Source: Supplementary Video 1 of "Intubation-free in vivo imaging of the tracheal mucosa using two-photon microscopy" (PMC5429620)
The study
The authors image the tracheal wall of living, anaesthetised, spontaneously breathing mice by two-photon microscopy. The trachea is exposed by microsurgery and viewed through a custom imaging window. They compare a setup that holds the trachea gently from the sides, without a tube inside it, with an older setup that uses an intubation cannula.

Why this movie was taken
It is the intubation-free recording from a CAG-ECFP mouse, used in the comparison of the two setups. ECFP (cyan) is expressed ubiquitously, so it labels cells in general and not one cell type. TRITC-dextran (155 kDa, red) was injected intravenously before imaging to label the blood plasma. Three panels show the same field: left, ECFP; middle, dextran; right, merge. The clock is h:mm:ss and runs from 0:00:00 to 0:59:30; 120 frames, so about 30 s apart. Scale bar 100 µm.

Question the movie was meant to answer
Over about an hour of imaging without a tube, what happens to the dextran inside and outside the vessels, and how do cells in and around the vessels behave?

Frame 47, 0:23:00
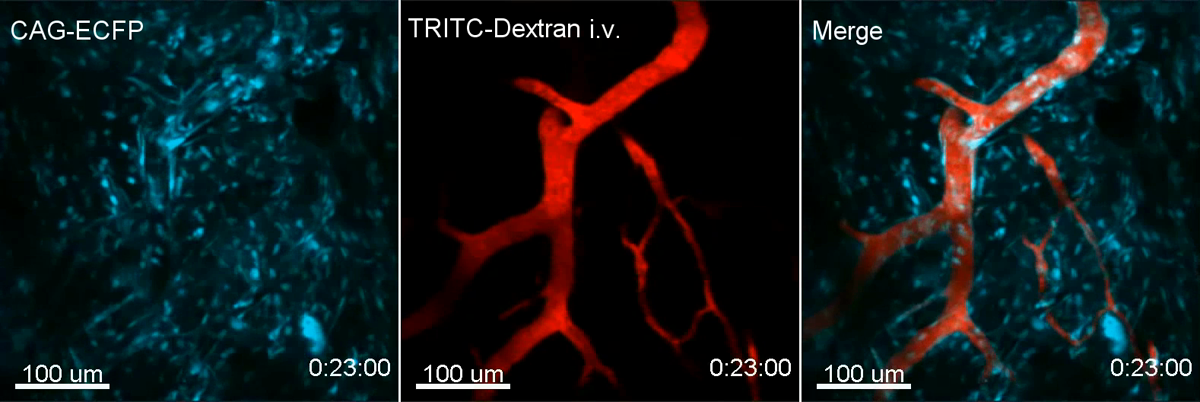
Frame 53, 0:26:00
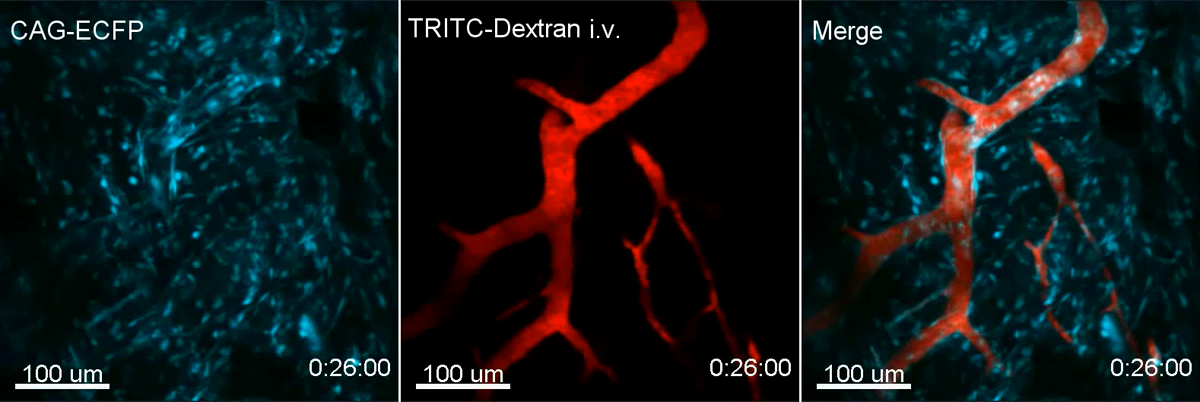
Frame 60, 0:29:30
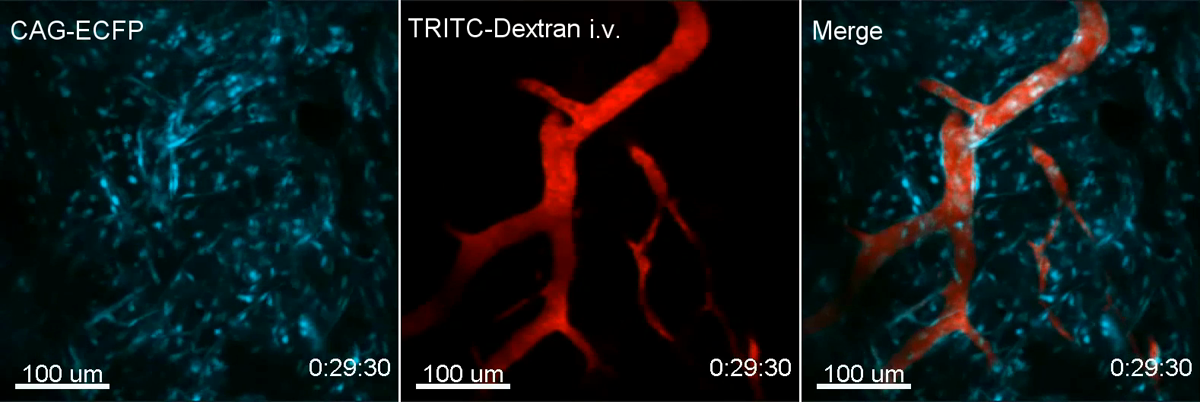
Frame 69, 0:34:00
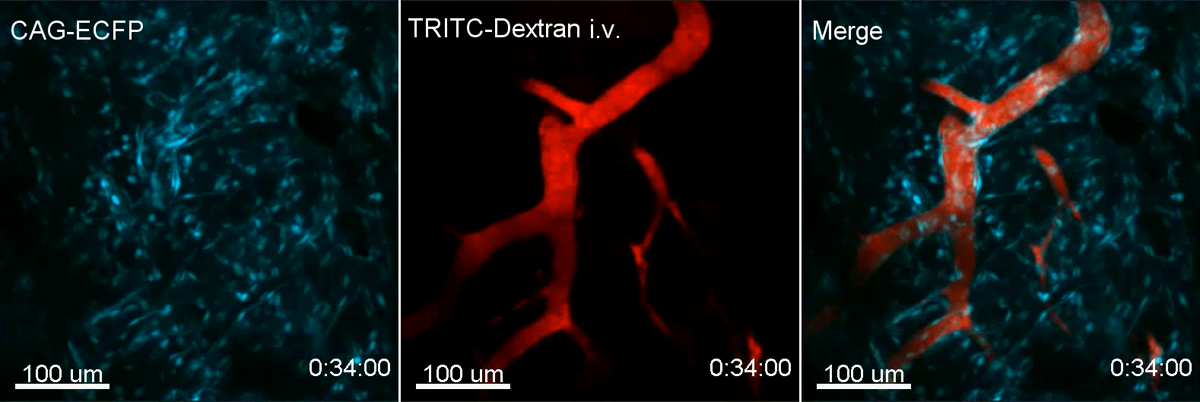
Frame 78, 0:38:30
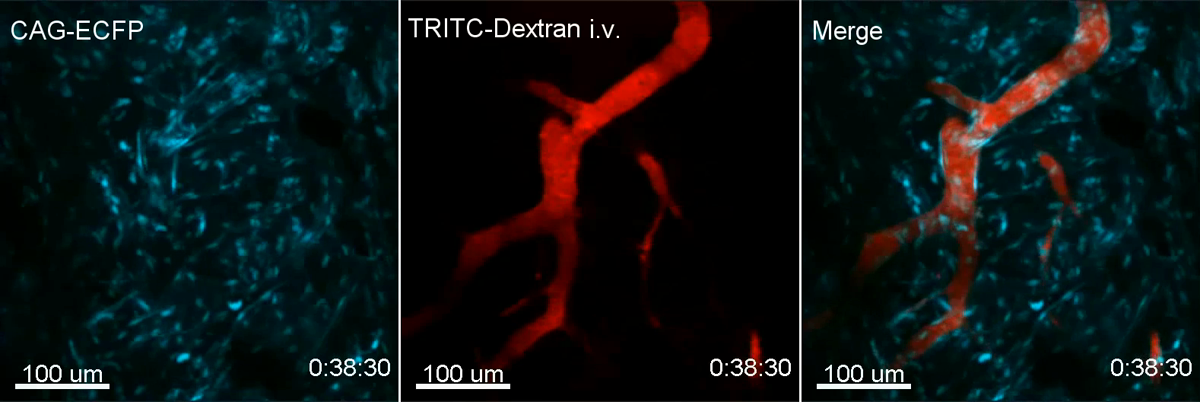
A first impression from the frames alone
A small dextran-positive tuft at the venule wall persists and stands out more as the lumen dims. Seen: the dextran close-ups show a faint dot or bump just outside the wall from about frame 38. It persists through frames 52-89, and by frames 103-120 it is a small, irregular, granular bright spot while the neighbouring lumen and lower branches fade. The notes do not describe it. Known: perivascular macrophages can take up circulating or leaked dextran, and inflamed venules can leak at focal sites. Inference: this could be a perivascular macrophage accumulating tracer, or tracer trapped at a focal endothelial gap, and so an earlier and more local sign of barrier change than the diffuse haze. A tiny side vessel coming into the imaged depth is the main alternative.

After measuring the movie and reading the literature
Blood tracer builds up at one vessel-wall spot
In one movie of a living mouse windpipe, a single roughly cell-sized spot on the outside of a small vein gains injected blood dye for most of an hour while the dye signal inside the vessel fades, so dye is probably being held there, though by what is unknown.

What needs saying first: this is one spot in one mouse, no marker or z-stack is available, and the search for a cell body at the spot came out mostly against one.

The spot itself is real. It lies just outside the main venule's wall, opposite the left branch, about 7-12 um across. It is absent at the start, visible by frames 30-34, and rises from 1 to 42 (frame 37), 60 (53), 76 (73) and 86 (117), while the lumen falls from a peak of 239 to 146. The rise slows and has a dip near frame 97, but the trend holds in the last third (rho +0.63). Of 108 bright candidate sites in the movie, 3 rise with time and only this one keeps rising.

The main worry is focus, since the displayed depth drifts in and partly back. Against a lower-trunk proxy the left branch nearly retraces its path and the spot does not. With four other proxies, including a vessel stub that itself lags, the late spot is brighter in every matched frame (16/16, 12/12, 19/19, 8/8). Against this, the spot correlates +0.71 with the stub relative to lumen, and no proxy is exact in deforming tissue, so a slowly filling side branch keeps about 0.17. No continuation is visible when the capillaries are best displayed.

I therefore infer local dextran retention (about 0.75). The holder is untested. Uptake by a wall cell is plausible because perivascular macrophages take up intravenous dextran in skin and near ganglion veins, and mast cells contact vessels in the trachea. But ECFP at the spot is ordinary for the wall through frame 97 (8-11 of 16 controls exceeded), its late excess is confounded, and the bright cell beside it carries almost no dextran (8-16 against haze 7-11). Dextran trapped outside a small endothelial gap fits nearly as well.

It does not cleanly repeat: 0 of 48 sites grow in the other intubation-free movie, with a larger dextran and another dye; in the intubated movie 51 of 123 grow, but leakage makes that unspecific, though wall granules are visible there.

The paper reports compartment averages only; Fig. 2a shows this field without marking the spot. The 'early sign of barrier change' idea rests on order in time at one site and is not shown. Likely a new place for a known behaviour; a z-stack with CD31 and CD206 or F4/80 would decide.

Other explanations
1. Dextran trapped outside a focal endothelial gap, in the basement-membrane or pericyte space (about 0.3). For: fixed at the wall, slowing growth, no distinct ECFP body, weak tissue haze later. Against: no local plume. One view cannot separate it from uptake.
2. Stub of a side capillary coming into the displayed depth, possibly filling slowly (about 0.17). For: the real stub at (505,300) also lags (14-24 in, 46-52 out) and the spot correlates +0.71 with stub/lumen; the tissue deforms, so no depth proxy is exact. Against: no continuation in frames 36-44 when the capillary bed is best shown; with the stub itself as proxy the late spot is still brighter in 16 of 16 (raw) and 12 of 12 (ratio) matched frames.
3. Platelet/leukocyte plug or dye-bearing cell in a wall pouch (about 0.08). Against: about 45 min in one place; not excluded.
4. Compression, saturation or ECFP bleed (about 0.02). Against: spot unsaturated; ECFP bodies of 90-167 beside it read only 8-16 in red.
The reader's idea of an early local sign of barrier change: only the order in time is seen (spot by frame 30-34, measurable haze from about frame 61-85), at 1 site; no causal link tested.

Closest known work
Nearest: PMC4961461 (opened, passages). In steady-state mouse ear skin, mostly sessile perivascular cells, mainly macrophages, become visible within the first hours after i.v. 2 MDa TRITC-dextran and extend protrusions through endothelium. Same: live imaging, i.v. TRITC-dextran, sessile perivascular signal. Differs: skin, identity proven, many cells. Left as new here: one unidentified site on a tracheal venule, followed from its first appearance.
PMC10733632 (opened, passages): dorsal root ganglion macrophages take up i.v. dextrans of 3-2,000 kDa (1-24 h), peaking at venous capillaries or veins. Differs: ganglion, tissue sections.
PMC4366375 (opened, passages): tracheal mast cells have protrusions toward and into vessels; no accumulation of i.v. dextran in the passages read.
PMC5976979 (search opening only): two-photon leakage measurement in cremaster venules, related to the gap rival.
PMC9560158 (search opening only): bronchus-associated macrophages capture inhaled antigen.
No paper found in these searches (titles and abstracts of open papers only) shows live dextran accumulation at a tracheal wall spot.

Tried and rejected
Early-late difference map: spot peak 77, but vessel-edge displacement gives 78 and 63, so not proof. ECFP block correlation as focus match: early-late 0.63, not informative because tissue deforms. Site near (600,133) follows the vessel edge. 'bot_right' trace in a check includes timestamp text; discarded. Top-hat puncta counts in videos 2 and 3 pick up vessel texture and fall with time in both; not used. Growth census in video 3 (51 of 123) not specific because of leakage. ECFP-at-spot versus wall: mostly no excess; late excess confounded. Bright ECFP neighbour as the carrier of the dextran: rejected.

